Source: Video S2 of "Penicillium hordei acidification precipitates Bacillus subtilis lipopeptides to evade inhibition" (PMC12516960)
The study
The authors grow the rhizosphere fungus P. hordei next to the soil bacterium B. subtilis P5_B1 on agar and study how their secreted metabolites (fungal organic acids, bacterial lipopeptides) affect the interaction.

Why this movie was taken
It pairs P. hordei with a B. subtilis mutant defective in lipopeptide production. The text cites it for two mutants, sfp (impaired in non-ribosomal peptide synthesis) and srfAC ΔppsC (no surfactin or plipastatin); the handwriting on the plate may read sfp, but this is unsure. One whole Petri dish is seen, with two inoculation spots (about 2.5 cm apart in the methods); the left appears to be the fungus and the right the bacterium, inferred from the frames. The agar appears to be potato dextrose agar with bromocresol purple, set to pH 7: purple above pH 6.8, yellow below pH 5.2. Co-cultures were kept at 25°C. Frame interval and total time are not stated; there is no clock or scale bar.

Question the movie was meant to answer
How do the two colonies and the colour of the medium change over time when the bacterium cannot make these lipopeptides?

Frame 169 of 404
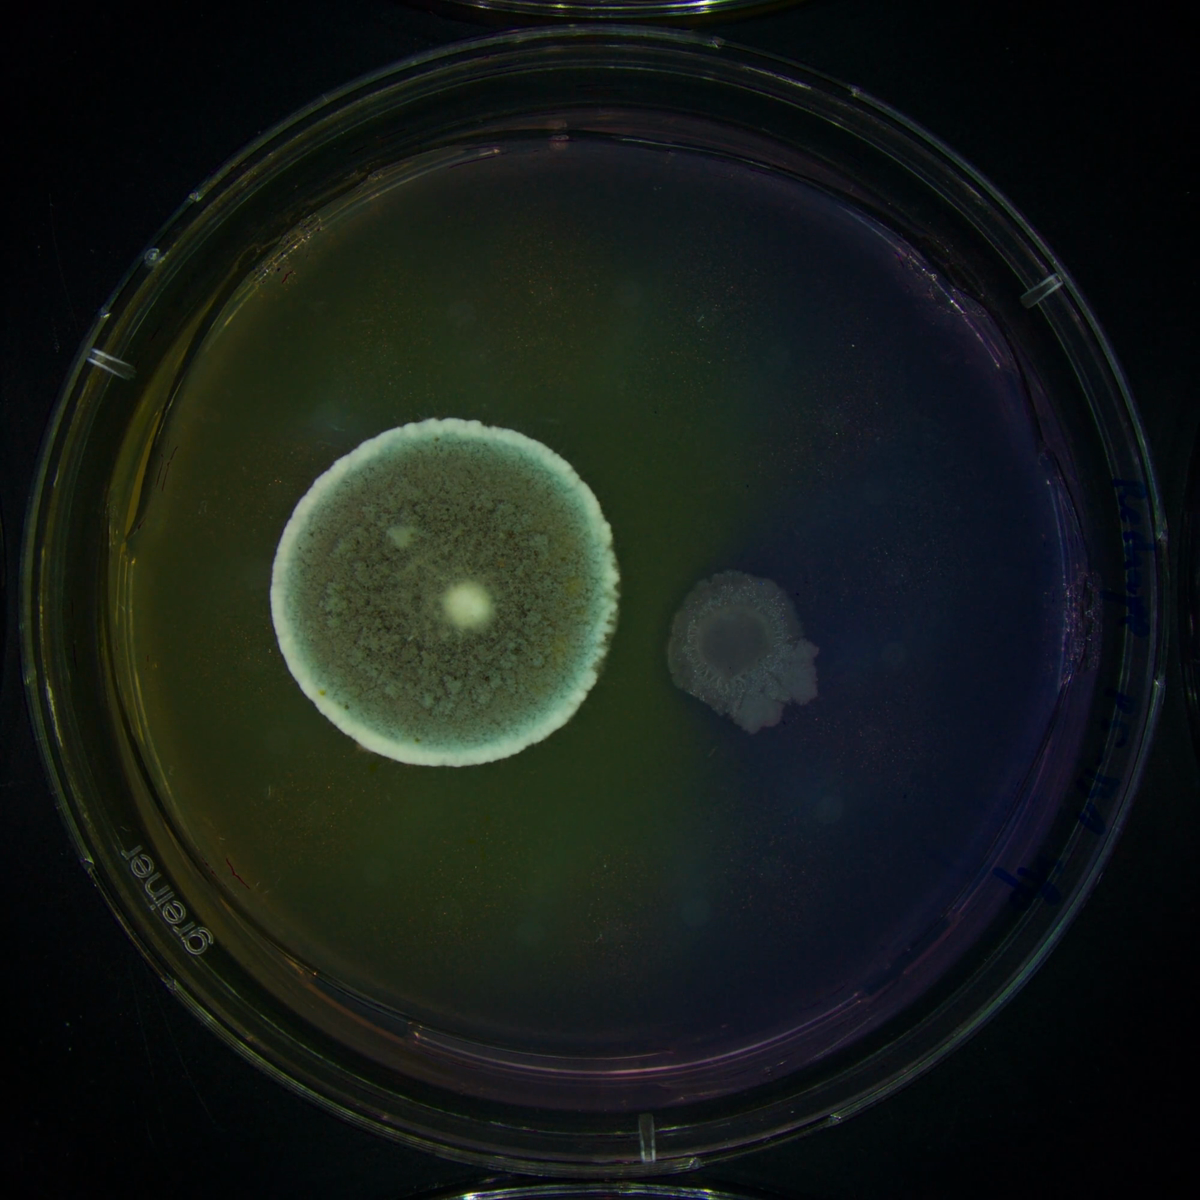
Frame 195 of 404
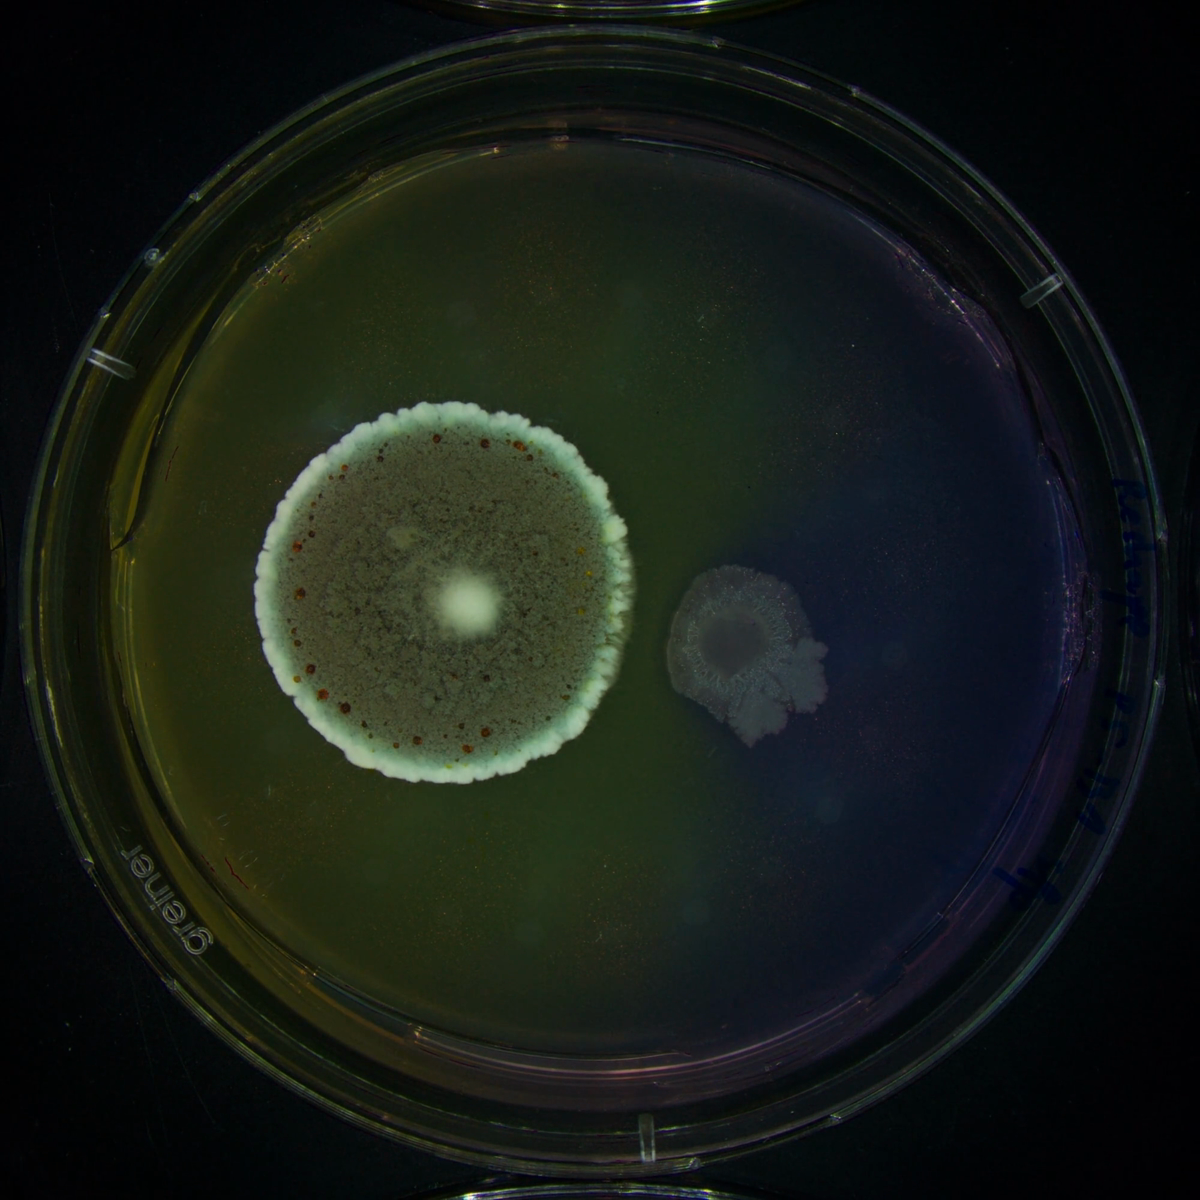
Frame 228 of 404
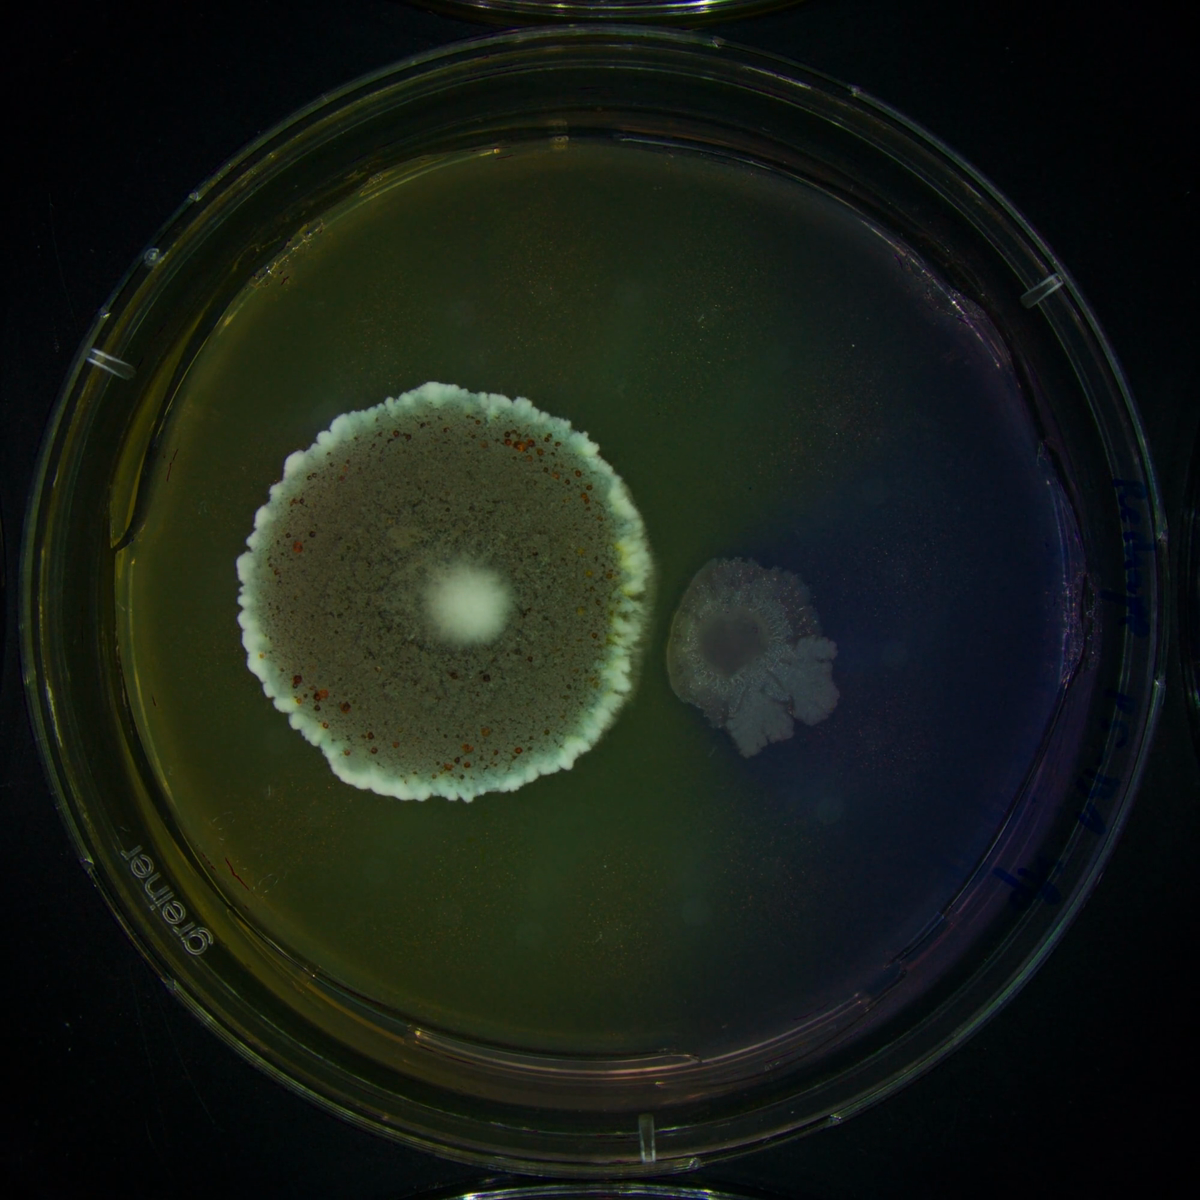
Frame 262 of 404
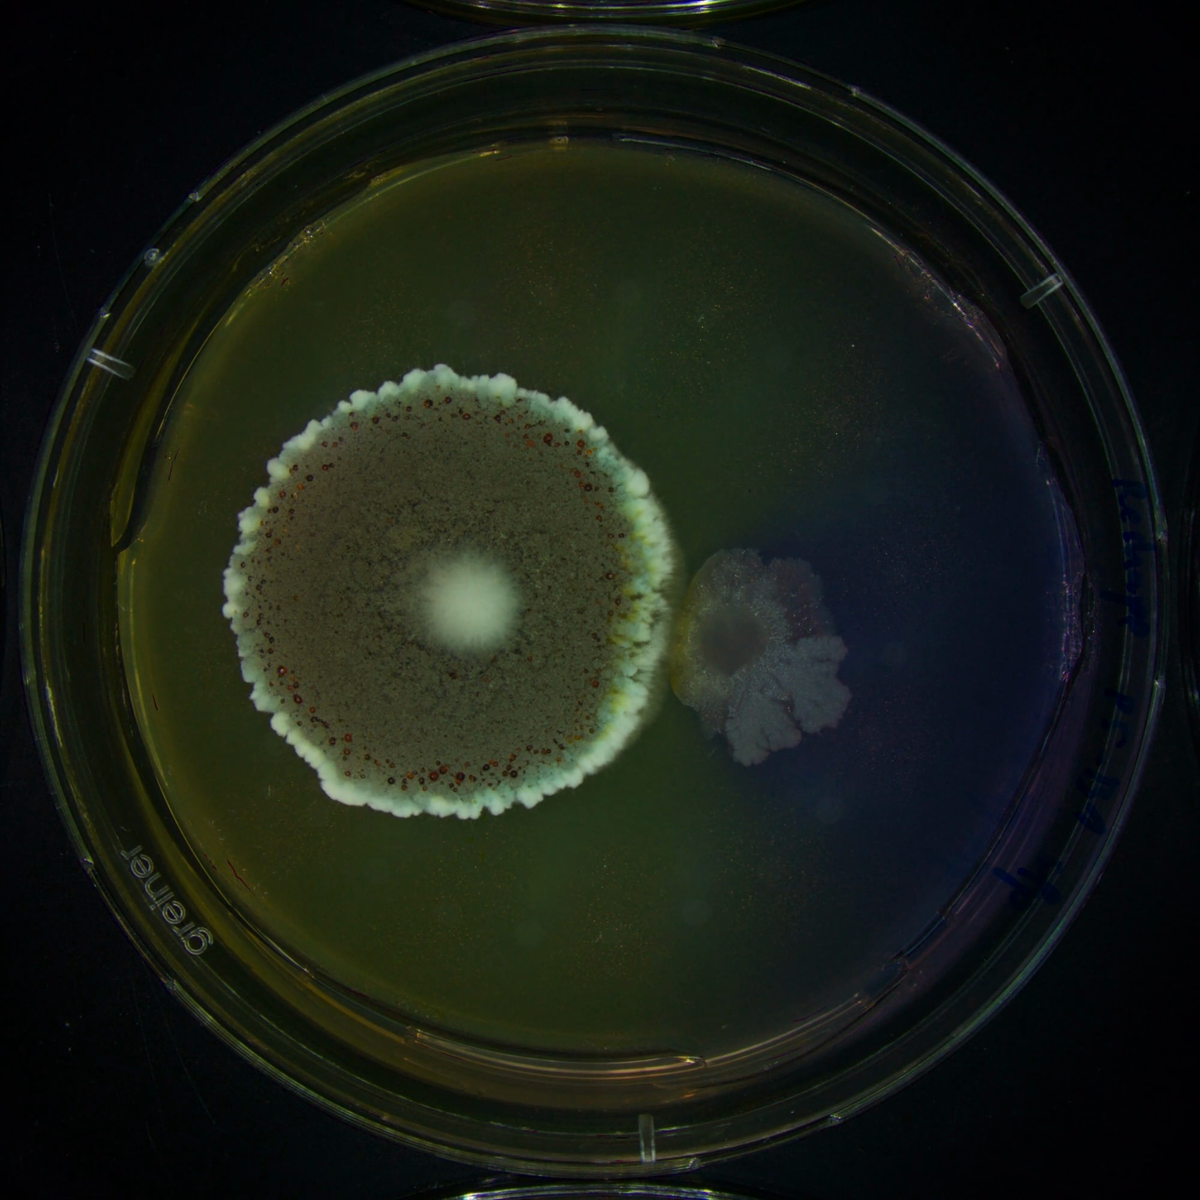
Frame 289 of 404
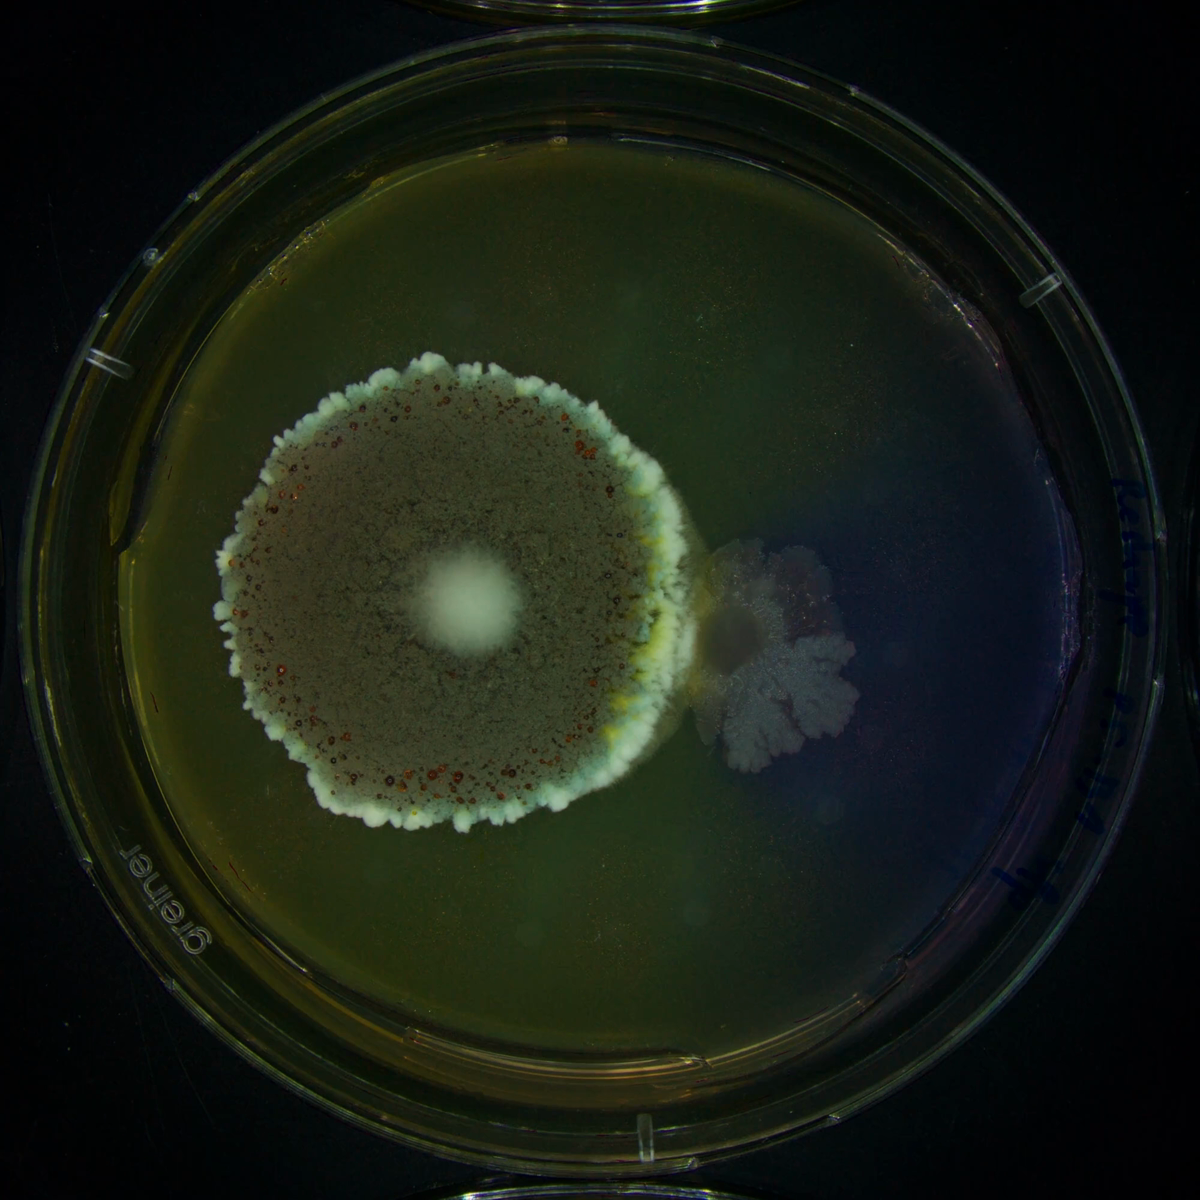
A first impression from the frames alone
A wedge of basic agar persists behind the bacterium like a pH shadow. Seen: agar on the bacterium's fungal side changes indicator state, and acid passes around both flanks, but a fan-shaped sector behind the colony stays basic out toward the dish wall. Some of it lies nearer the fungus than agar that has already turned acid. Inference: distance alone does not explain it. The bacterium may absorb organic acid, release ammonia, or do both. A source of base might be expected to make a halo more centred on the colony, and a sink more of a shadow, so the geometry can help separate the two. This occurs although the strain should lack the lipopeptides.

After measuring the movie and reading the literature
Mutant Bacillus still holds back fungal acid
In one dish, a Bacillus colony reported to lack its main lipopeptides kept a shrinking wedge of agar behind it from turning acid, about as large as in the one wild-type dish at matched frames, and both colonies first had a slightly more basic ring around them.

The tests that would settle the cause cannot be run here: no fungus-only, killed-bacterium or bacterium-only indicator movie exists, and there is one plate per strain.

What is seen. Penicillium hordei acidifies the dish from one side, and agar behind the Bacillus colony stays basic. At frame 301, on a ring 480 px from the fungus, the indicator index is -0.06 behind the bacterium but -1.10 to -1.35 at 50 degrees to either side. Basic agar begins 359 px from the fungus while acid agar on the flanks reaches 482 px. The wedge is not static: it narrows from about 124 degrees at frame 169 to about 20 at frame 403, when only 5% of the agar is basic and the fungus has overrun much of the colony.

It repeats in 1 of 1 other movie, the wild type in mirrored layout: 11.8% of the agar is basic at frame 301, against 12.4% with the mutant. That argues against lighting, agar depth or one stretch of wall. Simulated diffusion with no bacterial action fits poorly behind the colony (0.256 and 0.348); an acid sink or base source brings this to about 0.06-0.08. The two fit about equally, so the proposed shadow-versus-halo test does not decide.

Timing helps more. By frame 40, before acid arrives, a slightly more basic ring surrounds the colony in 2 of 2 movies and 0 of 4 sham spots; it is absent at frame 25. In the wild type the agar behind ends more basic than it began, which removing fungal acid alone cannot do. Against an intact mutant, its ring is weaker (+0.068 versus +0.113 at frame 61) and fades, and its front edge turns acid.

What is inferred. The colony makes the medium net basic, perhaps with acid uptake. The chemistry is untested. B. subtilis biofilms raise pH through acetoin synthesis, and deleting ammonia-synthesis enzymes had no effect there.

The source paper shows purple agar behind all strains in Fig 5A but does not name or measure a wedge in the passages read. Its sentence that the bacterium without lipopeptides 'lacks the ability to buffer the medium' is qualified, not overturned. B. subtilis restricting Aspergillus niger acid on the same dye is published, and an srfAC mutant did so less. What remains new is the wedge's time course, the early ring and the near-equal wedge in one mutant plate. Supplement images and the correction were not seen.

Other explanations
1. Distance or dish wall, no bacterial role: fits poorly, nearer agar stays basic; but the fungus-only plate was not available. About 5%.
2. Uptake or breakdown of acid only: fits the wedge equally well; does not predict the wild-type rise, and predicts the early ring only if acids of the medium are taken up. About 28% as sole cause.
3. Physical blocking by the colony or white-line precipitate: no white line is expected in the mutant, and a surface colony should not stop diffusion beneath it (inference). The paper's imaging text has terrestric acid extending across the wild-type colony nearly to its far edge, yet also says it halts at the precipitate. About 5%.
4. Passive buffering by biomass: does not predict a more-basic ring; untested with killed cells. About 7%.
5. Less fungal acid made: the paper reports raised terrestric acid with both mutants on day 9. About 3%.
6. Optical artefact: agar later covered by the pale colony reads lower, not higher, and sham spots show no ring. About 2%.

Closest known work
Nearest: PMC11130161 (opened, passages). B. subtilis beside Aspergillus niger on bromocresol purple restricts fungal acidification, and an srfAC mutant restricts it less, still intermediate relative to the uninoculated control. Same dye, bacterium and effect. Differs: fungus, LB medium, emphasis on surfactin and surface spreading; no wedge or early ring over time in the passages read. Left as new: the time course and shape of the wedge, its near-equal size in one mutant and one wild-type plate, and the ring before acid arrives.
PMC10936434 (opened, passages): B. subtilis biofilms raise pH through acetoin biosynthesis; deleting ammonia-synthesis enzymes had no effect. Possible mechanism; no fungus in the passages read.
PMC11942934 (opened, passages): Cupriavidus turns medium alkaline against Sclerotinia, also without fungal oxalate. Other organisms.
PMC12516960 (source, opened).
PMC11420290 (abstract only): a fungus alkalinises agar beside Streptomyces; the reverse partner.

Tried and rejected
Sink versus base source by wedge shape: no separation in the main movie over three acid-output laws and four diffusion constants; in the wild type the best base fits were slightly better behind the colony (0.059 versus 0.078), too little to decide. A coarser fit also put no-bacterium last. The automatic fungal radius stalled at 197-208 px, so hand-set radii were used in a check. A check failed (missing module). Matching movies by frame assumes equal frame intervals and similar acid output; neither is stated. Full persistence to frame 404 rejected: about 5% of the agar is still basic.

